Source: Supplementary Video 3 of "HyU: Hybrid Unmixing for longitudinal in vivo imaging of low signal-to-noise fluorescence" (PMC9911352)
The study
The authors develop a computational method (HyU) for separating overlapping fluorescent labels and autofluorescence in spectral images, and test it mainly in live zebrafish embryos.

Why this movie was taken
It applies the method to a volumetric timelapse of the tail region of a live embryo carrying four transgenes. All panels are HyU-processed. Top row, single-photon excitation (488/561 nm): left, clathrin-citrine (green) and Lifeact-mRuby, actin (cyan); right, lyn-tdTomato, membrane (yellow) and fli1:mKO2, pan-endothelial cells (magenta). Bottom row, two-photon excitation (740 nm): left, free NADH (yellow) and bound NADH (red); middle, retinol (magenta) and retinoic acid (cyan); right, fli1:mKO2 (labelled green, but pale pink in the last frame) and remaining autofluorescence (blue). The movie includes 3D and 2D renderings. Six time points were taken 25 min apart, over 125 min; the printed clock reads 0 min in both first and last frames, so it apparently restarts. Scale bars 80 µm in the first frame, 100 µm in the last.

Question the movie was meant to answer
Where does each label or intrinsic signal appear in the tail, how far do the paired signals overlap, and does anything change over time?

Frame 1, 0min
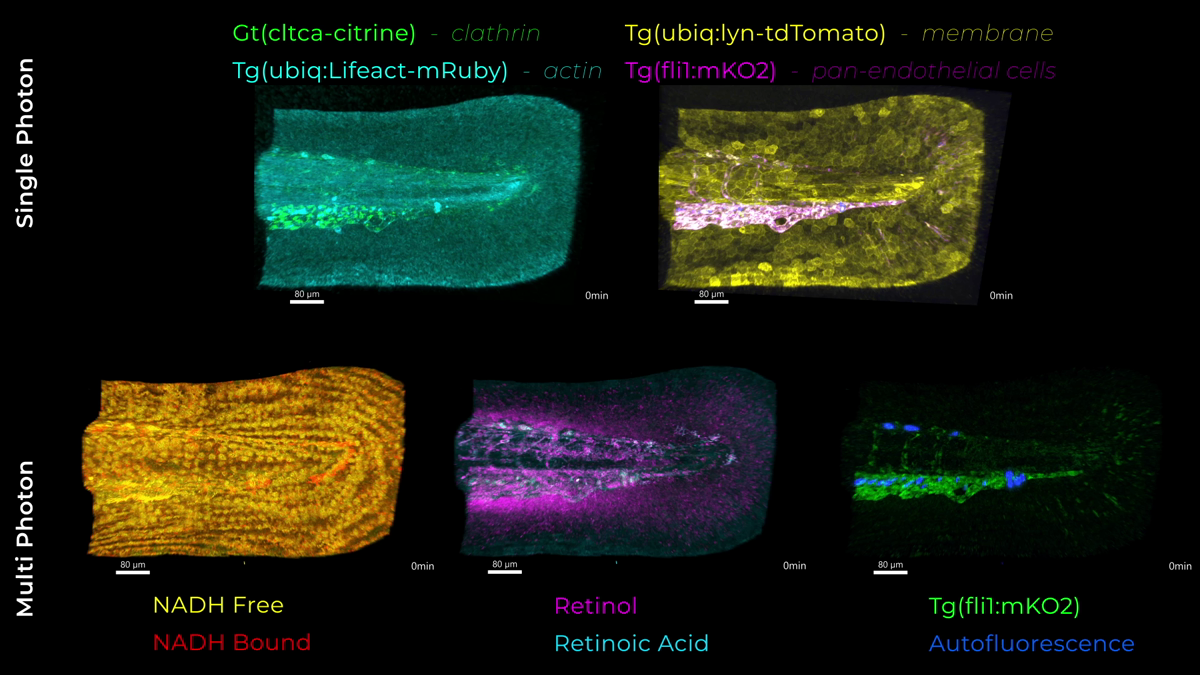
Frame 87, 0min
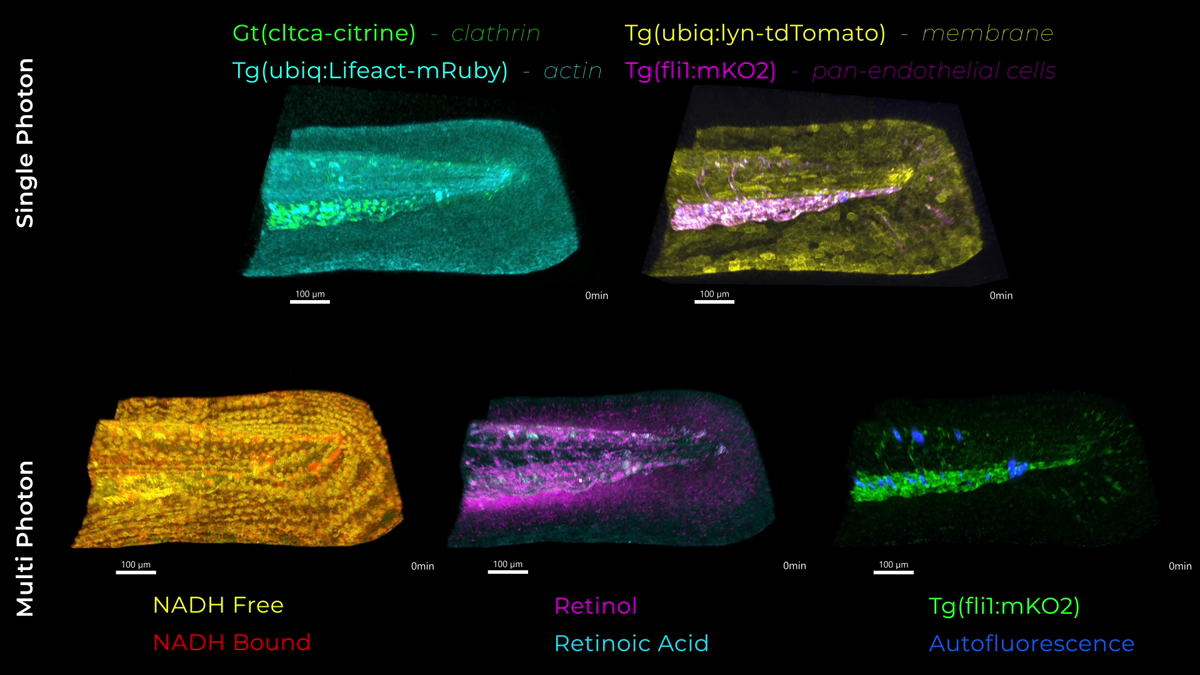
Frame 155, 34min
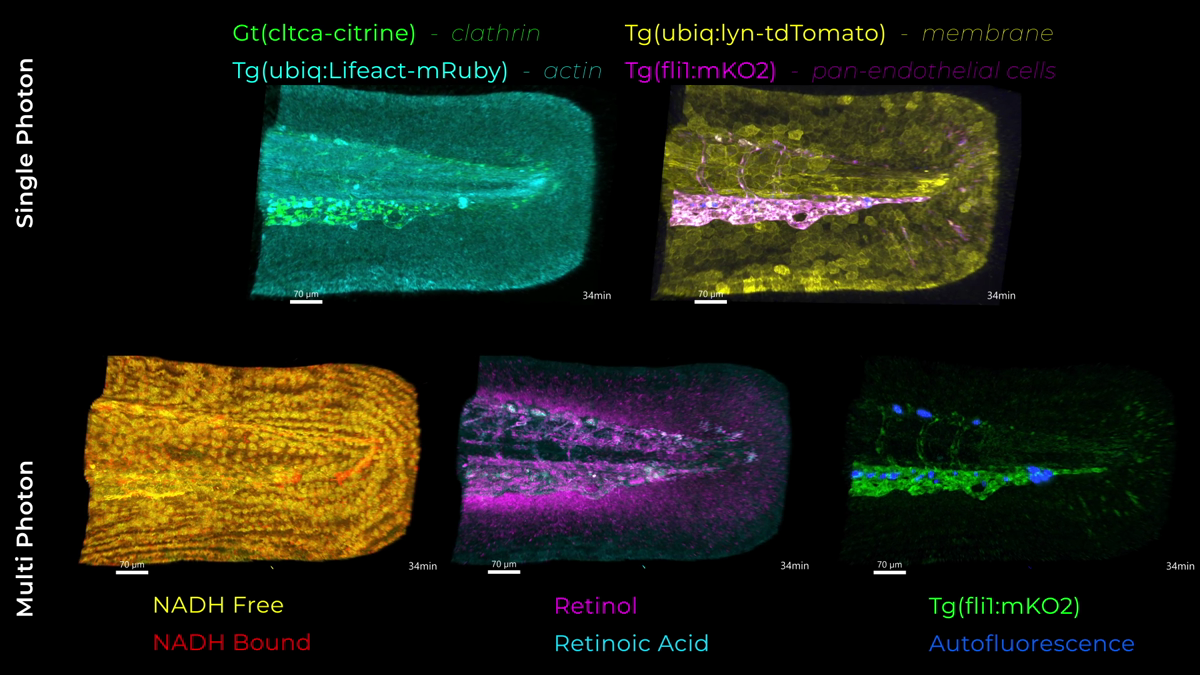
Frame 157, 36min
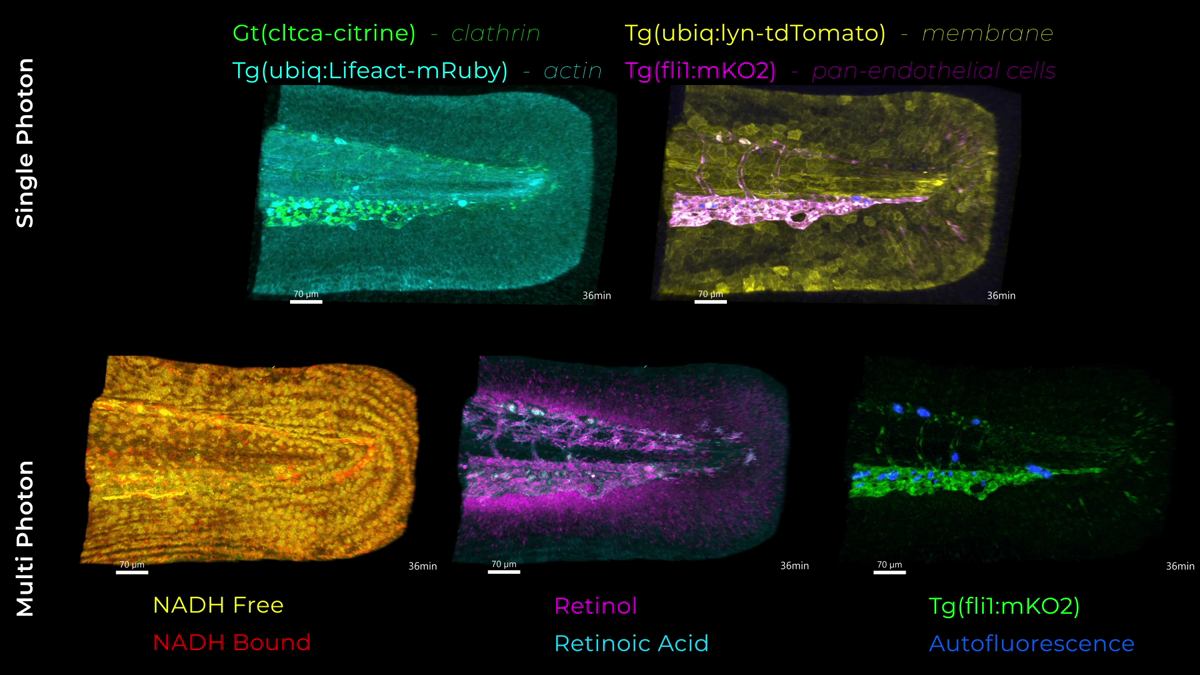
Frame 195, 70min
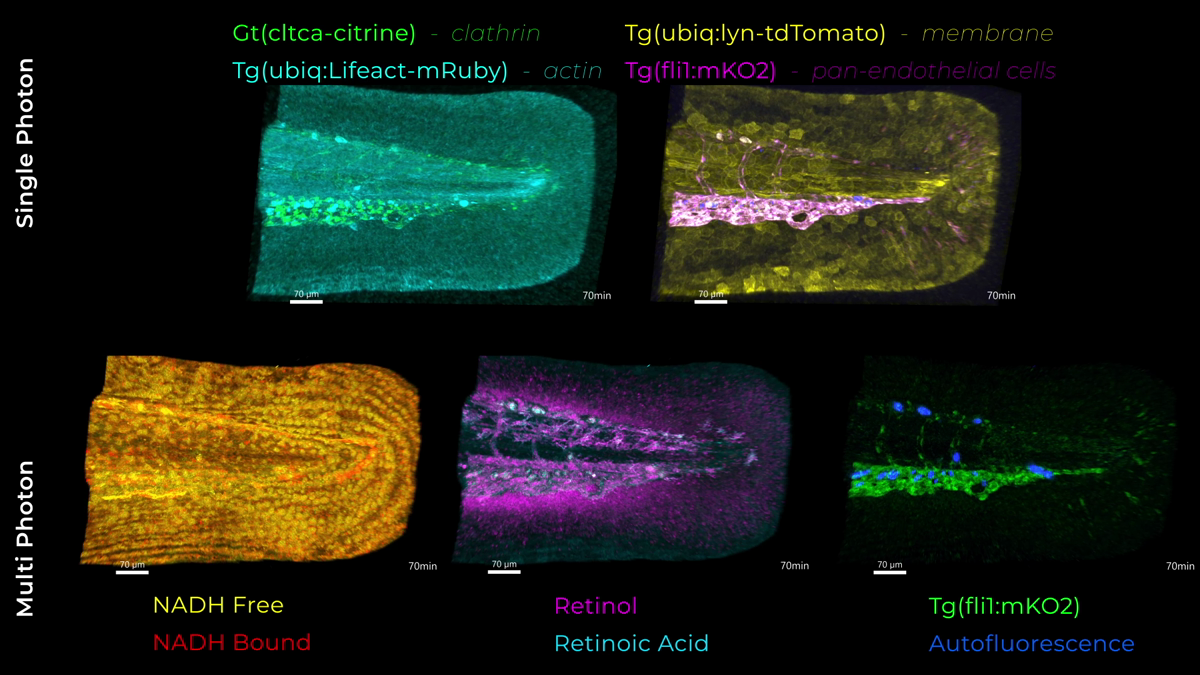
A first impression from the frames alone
A sharply bound-NADH-rich hook and dorsal line persist at the axial tip. Frames: a narrow line along the dorsal trunk border meets a hook that turns ventrally around the axial tip and ends in a fork. It is present in every volume, stands out most once overlying skin is removed (frames 394-630), and has no obvious counterpart in the residual autofluorescence display. Lifeact and lyn-tdTomato are also bright close to the hook. Inference: cells here could hold a distinct oxidative state, for example in the caudal end of the neural tube, notochord or fin primordium. Established: bound NADH emits bluer light than free NADH, so collagen-rich matrix such as notochord sheath, or pterin-containing pigment cells, could be assigned to the same component. Either a metabolic landmark or an unrecognised intrinsic fluorophore would be useful.

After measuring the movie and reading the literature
Glowing hook at tail tip, possibly pigment cells
In one young zebrafish, a thin hook-shaped line at the tail tip that software labelled as the metabolic molecule NADH has the outline of a row of pigment cells and carries matching green dots, but no test in the paper shows which cells or substance make it glow.

The cause of this signal is not established: the movie and the passages I read contain no hook spectrum, lifetime, pigment marker or metabolic challenge, and none can be recovered from rendered frames.

At three days the zebrafish tail carries pigment cells along its back and belly. The feature picked out here follows a similar outline. In the NADH panel a narrow red line runs along the dorsal edge of the trunk, turns round the axial tip and ends in a fork. A second red line lies beneath the caudal vein plexus, with a gap before the hook.

The observation stands for the one fish available, in 15 of 15 section frames: the bound-NADH component is 93-116 display units on the hook against 12-24 around it, almost unsaturated. It is also in the 3D volumes, Fig. 6 and Supplementary Fig. 15B. Actin and membrane labels are lower on the hook than beside it.

The metabolic reading is not supported, though not excluded. Puncta in the citrine component under visible excitation lie on the line, hook and fork: 66 of 75 detections, repeated views of the same puncta, against a mean of 12-25% with shifted panels. Spectra were chosen from this dataset's phasor cloud, with no pterin, elastin or collagen listed, so another blue emitter would have to enter a listed component. The legend places bound NADH redder than free, opposite to Fig. 5g; this may be a labelling slip.

Pigment-lineage cells are my best guess, about 50%. PTU blocks melanin without removing the cells (established), and the stocks could carry xanthophores, which fluoresce green at 488 nm. The streak has a known gap at the future caudal fin. Several results point the other way. The puncta do not fill the hook, and they dim while bound signal does not, so they may be genuine clathrin-citrine or a second fluorophore. PTU-treated zebrafish melanophore regions were dark at 488 nm. The dorsal line also carries retinoic-acid component, and the stellate cells beside the hook carry that component rather than bound NADH. The puncta match fell to 50-64% when vein-plexus puncta were included.

Matrix (20%), other cells (15%) and true bound NADH (10%) remain. The raw 740 nm spectrum of the hook, or siblings with and without pigment cells, would decide. Supplementary Figs. 9, 10 and 26 went unopened. The paper plots the structure; I found no comment on it. Its use is as a caution when reading unmixed NADH maps in larval tails.

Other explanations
1) Unmelanised melanophores, inside the 50%. For: streak-with-gap layout; PTU-treated Xenopus melanophores fluoresce (peak ~480 nm at 405 nm excitation, ~550 nm at 488 nm). Against: negative in zebrafish at 488 nm; 480 nm is redder than the NADH components here (~440-450 nm). Two-photon untested. 2) Matrix (collagen, elastin) at the axial/fin-fold boundary, about 20%. For: thin, static, boundary-following, blue emission. Against: fork and citrine-component puncta; authors told a reviewer they detected no measurable collagen at 740 nm, though neither collagen nor elastin is among this dataset's spectra. 3) Truly high protein-bound NADH, about 10%. For: it is the assigned component. Against: the line extends dorsally and ventrally far from the tip; endmembers were chosen from the phasor cloud; Supplementary Fig. 15A's legend gives 'bound' a redder peak (~450 nm) than 'free' (~440 nm), the reverse of Fig. 5g, so either the legend is swapped or the names are insecure. None of this excludes NADH. 4) Other cells (fin-fold mesenchyme, nerve) about 15%: not tested. 5) Display or registration artefact, about 5%: little saturation, and two separately excited panels agree.

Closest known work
Nearest: PMC9911352 (source, opened in part, with figures) plots the same structure as NADH bound with no comment found. PMC12897640 (opened in part): pigment-lineage autofluorescence after tyrosinase loss in Xenopus, green fluorescence of zebrafish xanthophores, and a negative for PTU-treated zebrafish melanophore regions at 488 nm; same idea of pigment cells confounding imaging, but no 740 nm two-photon, no NADH assignment, no tail-tip hook. PMC1950712 (opened in part): 72 hpf melanophore streak gap marking the adult caudal fin primordium; same layout, no autofluorescence. PMC9534927 (search abstract only): keratin may interfere with signal assigned to NADH in keratinocytes. Left as new, if confirmed: only that pigment-streak-like structures in a 3 dpf tail fall into an NADH component.

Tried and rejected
Saturation as the source of contrast: at most 3% of mask pixels. Actin or membrane enrichment on the hook: rejected. Retinoic-acid component: lower on the hook (22-24 versus 31-32) but higher on the dorsal line (35-39 versus 29-32), so the line is mixed and not purely bound-NADH. Residual autofluorescence overlap: none. Puncta matching over a wider area that included vein-plexus puncta scored only 50-64%; confining the area afterwards gave 80-100%, so the higher figure depends on that choice. Best alignment in several frames was 3-5 px off the predicted one. Citrine-component signal falls with time while bound does not, which speaks against one shared fluorophore. Hook bound rose from 93 to 116 and fell to 98 in interpolated, display-scaled frames: not interpreted.

